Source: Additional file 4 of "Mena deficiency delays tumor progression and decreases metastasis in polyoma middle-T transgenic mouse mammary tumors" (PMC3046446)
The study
The authors cross mice lacking Mena, an actin-binding protein that regulates actin filament assembly, with MMTV-PyMT mice, which develop mammary tumors. They compare Mena wild type, heterozygous and Null animals to test what Mena does in tumor progression, spread and mammary gland development.

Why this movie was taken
It is the Mena Null member of a set of three (wild type, heterozygote, Null) used to score cell movement inside living primary tumors. It is intravital multiphoton imaging of the mammary tumor in a mouse. White = CFP tumor cells; green = GFP macrophages (Csf1r-eGFP); black = tumor stroma and vasculature. Single panel, 15 frames, 512 by 512 pixels. Movies lasted 30 min and each volume took 2 min, so frames are probably about 2 min apart. The caption says 60×, the methods a 20× objective. No clock or scale bar is visible in the frames supplied. The authors counted a movement event as a shift of at least one cell diameter.

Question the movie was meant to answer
Do tumor cells in a Mena Null primary tumor move during 30 min, and if so how many and where?

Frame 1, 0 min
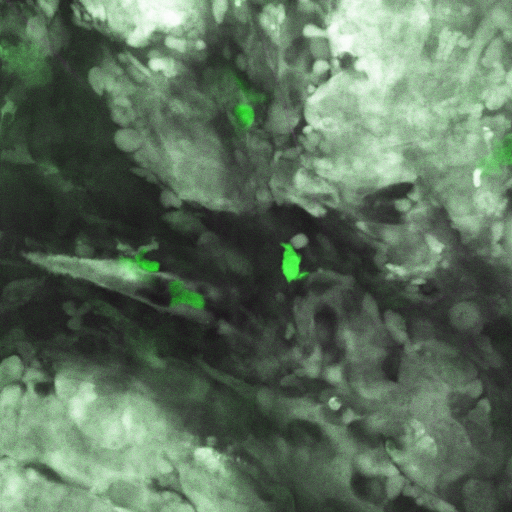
This is a living PyMT mammary carcinoma, in which CFP-expressing tumor cells form crowded epithelial nests separated by unlabelled stroma and vessels, with Csf1r-eGFP macrophages among them. In other work on PyMT tumors, macrophages secrete EGF and tumor cells answer with CSF-1, a loop that draws both cell types along collagen and toward vessels. To move, a tumor cell must extend actin-driven protrusions. Mena normally supports these by keeping filament barbed ends elongating and opposing their capping. Every tumor cell here lacks Mena, so the experiment asks whether cells can still leave their neighbours and travel at least one cell diameter in 30 min.

At the start, most tumor cells sit in cohesive nests. Rounded cells bulge from the nest margin into the stroma, and a few CFP-positive cells lie apart from it, so these are the places to watch. One macrophage with short pointed processes lies in the central stroma, touching or nearly touching a small round CFP cell. Two more lie along a tapered CFP-bright strand, perhaps an elongated tumor cell or cord, and another, with a rounded body, sits within the upper nest. These arrangements would allow local signalling, but a single frame cannot show whether any cell is migrating.

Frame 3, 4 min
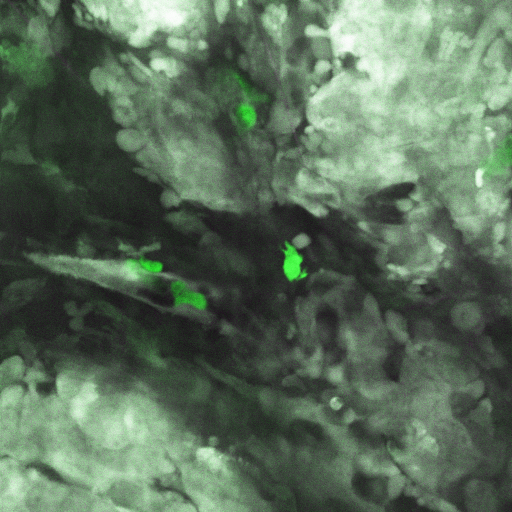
The macrophages are remodelling their edges while the tumor cells stay in place. The macrophage on the tapered strand draws in the hooked arm it held up toward a pale branched structure: the arm is shorter at 2 min and only a stub at 4 min, though tilting out of the optical plane could look similar. The central stromal macrophage keeps its position, but its single pointed upper tip splits into a fork, and its lower process shortens and sprouts a small side branch. This is probably local sampling of the surroundings by actin turnover. Mena was deleted in the whole animal, so these macrophages should lack it too. T cells and dendritic cells, which are related leukocytes, have no detectable Mena even normally (PMC9581539), so other actin regulators such as VASP or Arp2/3 may be enough for this.

The small CFP cell beside the central macrophage keeps its size and place. The bulging cells at the nest margin keep their neighbours, and the tissue drifts slightly as a whole. No tumor cell has moved one cell diameter, but 4 min is too short to call them immobile.

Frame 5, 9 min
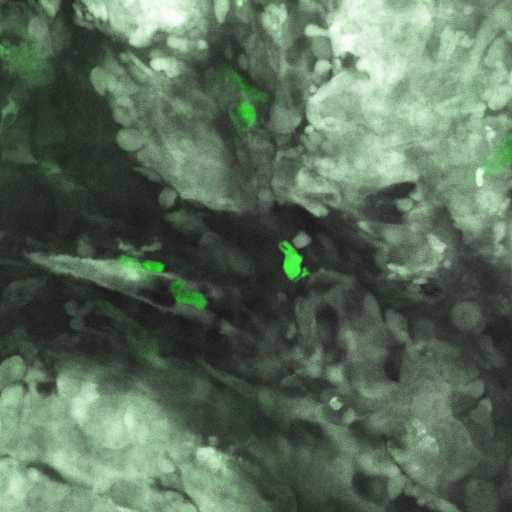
The central macrophage keeps reshaping its leading edge without moving its body. The forked upper tip lengthens along the flank of the small CFP cell, and by 9 min its two prongs meet at their ends around a small unlabelled gap. This could be a ruffle or cup closing to take up fluid or debris, or just two processes touching, since nothing is seen entering the cell. On the tapered strand, the macrophage loses its remaining stub and becomes a compact oval, shifting slightly along the strand. GFP signal grows behind it along the strand's upper edge, perhaps a second macrophage or part of the same cell coming into focus.

One tumor cell at the lower nest margin is starting to separate: it draws in the lobe that joined it to the nest, is nearly round by 6 min, and has a clear gap between part of it and the nest by 9 min. This might be loosened adhesion, rounding before division or a small focal shift. It has moved only about 0.3 of its own diameter relative to the tissue, and the other tumor cells, including the small one beside the macrophage, stay in place.

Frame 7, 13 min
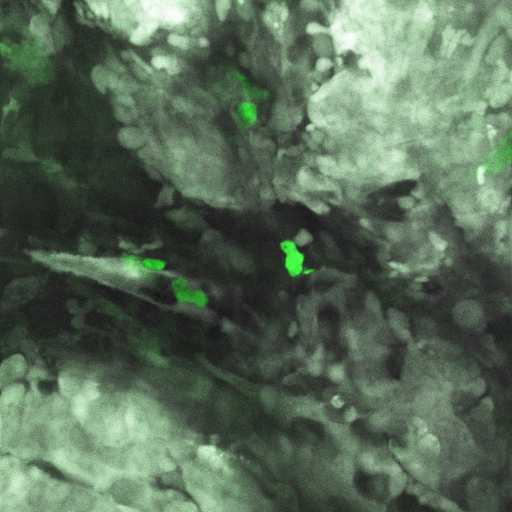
The rounded tumor cell at the lower nest margin has become a protrusive one: by 11 min it is angular, with short points reaching into the stroma, and it keeps that shape at 13 min while staying beside the nest. This argues against the rounding before division suggested earlier, since such a cell would normally stay spherical. It probably reflects actin-driven extension without Mena, perhaps through Arp2/3, formins or the related proteins VASP and EVL, although a different slice through the cell could contribute. Its body has moved less than one cell diameter, so it does not count as a movement event.

The central macrophage draws its looped tip together, and the enclosed gap shrinks to a small dark spot by 13 min. That fits a closing ruffle or cup, or simply processes merging, and uptake remains unproven. Its branched lower process thins to a single spike. The small tumor cell beside it stays in place, and the macrophages on the strand change little.

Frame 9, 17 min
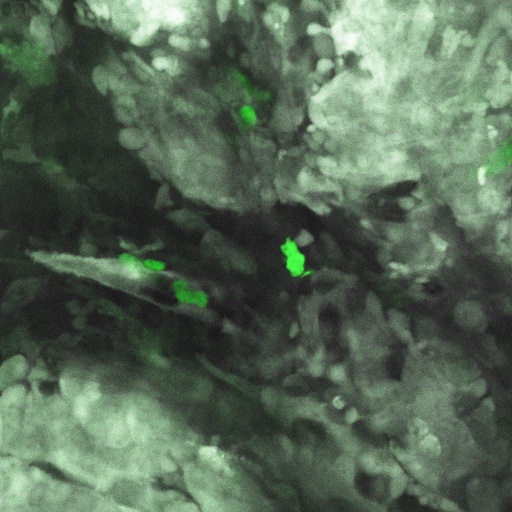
The tumor cell at the lower nest margin is moving slowly into the stroma while it stretches. Relative to the surrounding tissue its body is now about two thirds of a cell diameter from where it started, up from under half at 13 min. The cell has lengthened, with pointed corners toward the stroma and a narrow end still reaching back to the nest margin. That fits a cell protruding ahead while its rear stays anchored, which it is doing without Mena, though a changing slice through the cell could exaggerate the stretch. It has not yet travelled one diameter.

At the edge of the large bright nest across the cleft, a club-shaped tumor cell stays put while the stalk joining it to that nest begins to thin. The small cell beside the central macrophage and the other margin cells hold their positions.

The central macrophage fills in the gap in its looped tip: the dark spot is fainter but still traceable at 17 min, while a new short spike grows beside it from 15 min. This fits a ruffle or cup closing as a fresh protrusion starts, with the body in place; uptake remains possible but no vesicle is seen. On the tapered strand, the GFP patch behind the oval macrophage gains its own outline, so it is more likely a second macrophage. The rounded macrophage in the upper nest shrinks and loses some signal, perhaps by sinking out of the optical plane.

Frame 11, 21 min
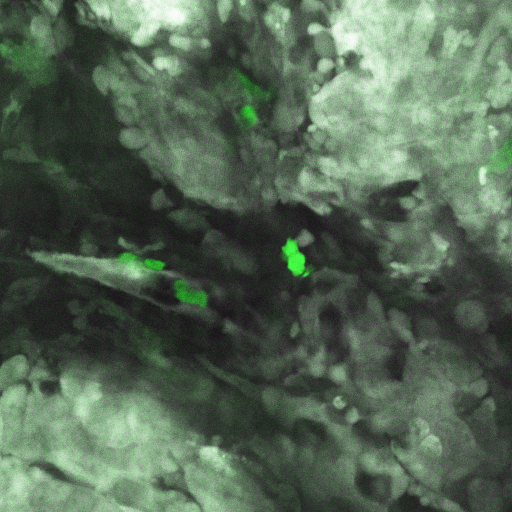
The tumor cell at the lower nest margin lets go of the nest. At 19 min it is still tall and narrow, with one end reaching back to the margin; by 21 min that end has been drawn in and the cell is compact and broader, with a blunt corner facing the stroma. Its body is now about 0.9 of a cell diameter from its start, relative to the tissue. Extension, a held rear and then rear retraction are the steps of a migrating cell, so this cell probably combines actin turnover and contraction into slow migration without Mena. It has not quite reached the one-diameter criterion.

The club-shaped cell at the edge of the large bright nest is losing its connection: the stalk has dimmed to a thin thread by 21 min, while the head stays where it was.

The central macrophage shortens its upper spike and narrows at the waist between two lobes, while its lower spike becomes a short, stubby foot. These reversals again favor local probing. Above the strand, one arm of the pale branched CFP-positive structure begins to lift and extend as the other fades, so it is probably a living cell process. The macrophages in the upper nest and on the strand change little, and the small tumor cell stays beside the central macrophage.

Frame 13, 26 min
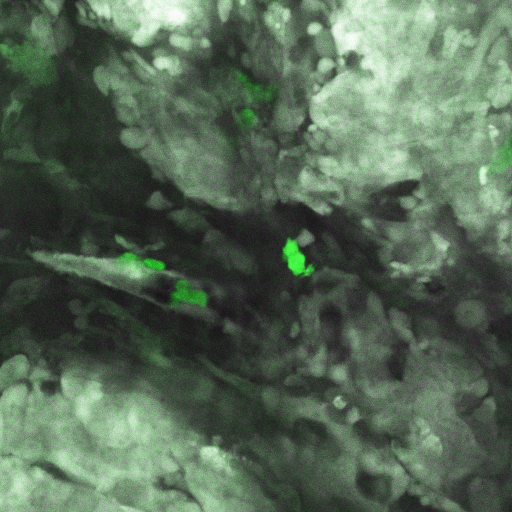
The tumor cell at the lower nest margin has now travelled about one cell diameter relative to the tissue, reaching it at 24 min and edging further by 26 min. The nest margin does not follow, and a wide dark gap separates the two, so this just meets the criterion for a movement event. The cell stays flattened, with a pointed corner on each side. Movement is therefore possible here without Mena, although it is slow.

The club-shaped cell at the edge of the large bright nest loses its stalk: the thread still seen at 21 min is gone at 24 min, leaving a separate rounded cell. The head has hardly moved, so this is probably a broken or retracted connection rather than migration, and a stalk leaving the optical plane could look similar.

The central macrophage shifts its probing to the end away from the small tumor cell, where the stubby foot lengthens by 24 min and is brighter and forked by 26 min. On the strand, the lobed macrophage spreads at its base toward the dark gap beside it while the oval one holds still. The pale branched process keeps extending one arm. In the upper nest, the rounded macrophage fades to about half its peak signal as the spindle above it becomes broader and ragged, which could be reshaping or a cell leaving the optical plane.

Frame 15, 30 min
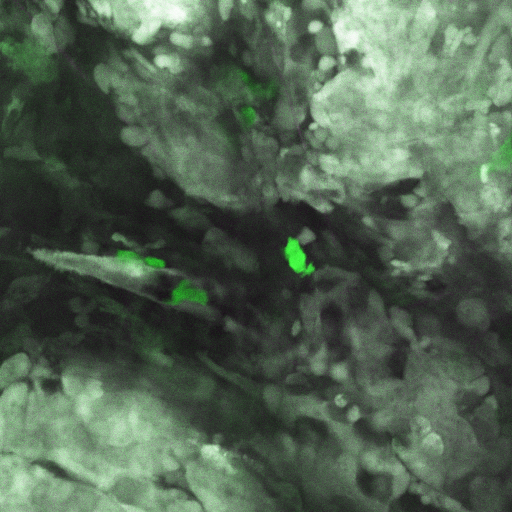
The tumor cell at the lower nest margin ends the recording about 1.1 cell diameters from where it began, relative to the tissue, and slows over the last 4 min while keeping its pointed corners. I count it as one slow movement event just above the threshold. Measured from 6 min, when the cell was first fully rounded, it has moved almost exactly one diameter, so the count depends on the starting outline. The other tumor cells end where they began: the small cell still sits beside the central macrophage, and the rounded cell that lost its stalk stays in place. Mena is thus not strictly required for this migration, but macrophage contact alone does not set the small cell moving. One field cannot assign the rarity of movement to Mena loss, and movement out of the plane could be missed.

The pale branched process near the strand extends its lifted arm further, now clearly beyond its starting reach, while its other arm is nearly lost from view. The macrophages keep remodelling in place. The central one fills in its waist and becomes a smoother spindle, and its foot thickens into a compact knob, probably through cortical actin turnover and contraction. The lobed one on the strand merges its upper lobe into a single dome and keeps a pointed foot along the strand's wall. In the upper nest, the rounded macrophage stays dim and the ragged spindle changes little.

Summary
In this PyMT tumor, most Mena-deficient carcinoma cells stay in cohesive nests while stromal macrophages continually reshape. The central macrophage extends a forked tip that meets around a gap by 9 min. The gap fills in by about 19 min as new spikes grow beside it; the cell forms two lobes by 21 min and is a smoother spindle with a knobbed foot at 30 min, with its body in place. This is probably actin-driven probing. On the tapered strand, one macrophage retracts its arm by 6 min and another spreads its base by 26 min. In the upper nest, a rounded macrophage fades after 13 min, perhaps leaving the optical plane.

Most tumor cells move only with tissue drift. The exception is a cell at the lower nest margin: it rounds by 6 min, opens a gap by 9 min, stretches with its rear still at the nest until 19 min, releases it by 21 min, and passes one diameter at about 24 min. A second cell, at the edge of the large bright nest, loses the stalk joining it to that nest between 13 and 24 min without travelling. A branched CFP-positive process above the strand extends one arm after 17 min.

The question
Yes, but rarely and slowly: I count one movement event, into the stroma beside the lower margin of the upper nest. After removing tissue drift, the cell's center moves about 1.1 of its own diameters in 30 min, or 1.0 if measured from 6 min, when it is first fully round. Comparison cells, including the small one beside the central macrophage, move about a tenth of that or less. The event is close to the threshold, and a changing optical slice could account for some of it. The stalked cell detaches but does not count. In the wild-type and heterozygous companion movies some small stromal cells also change position, but I did not count them, and one field per genotype cannot show whether Mena loss causes low motility.

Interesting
1. The marginal tumor cell goes through rounding, stretching, rear release and slowing while it leaves the nest. Mena is not essential for this slow migration, with VASP, EVL, formins or Arp2/3 perhaps sufficing. The displacement is fairly certain, the mechanism a guess. Test: track nest-relative displacement in three dimensions across genotypes, then deplete these regulators.

2. The central macrophage forms a loop whose gap shrinks and disappears without the cell travelling. This could be macropinocytosis, debris sampling or simple ruffling. The loop is clear, uptake is unproven. Mena loss may matter little here, since dendritic cells have no detectable Mena yet need EVL and VASP for full macropinocytosis (PMC9581539). Test: image injected fluorescent dextran faster, with a membrane or actin reporter, in macrophages with and without Mena, EVL and VASP.

3. The club-shaped tumor cell's stalk thins from about 15 min and is gone at 24 min, leaving a rounded cell in place. It could be a retracting process, a late division bridge, or a cell or fragment shed from the nest. The loss of the connection in this plane is clear, its nature is not. Test: image through depth with a nuclear label and a caspase reporter.

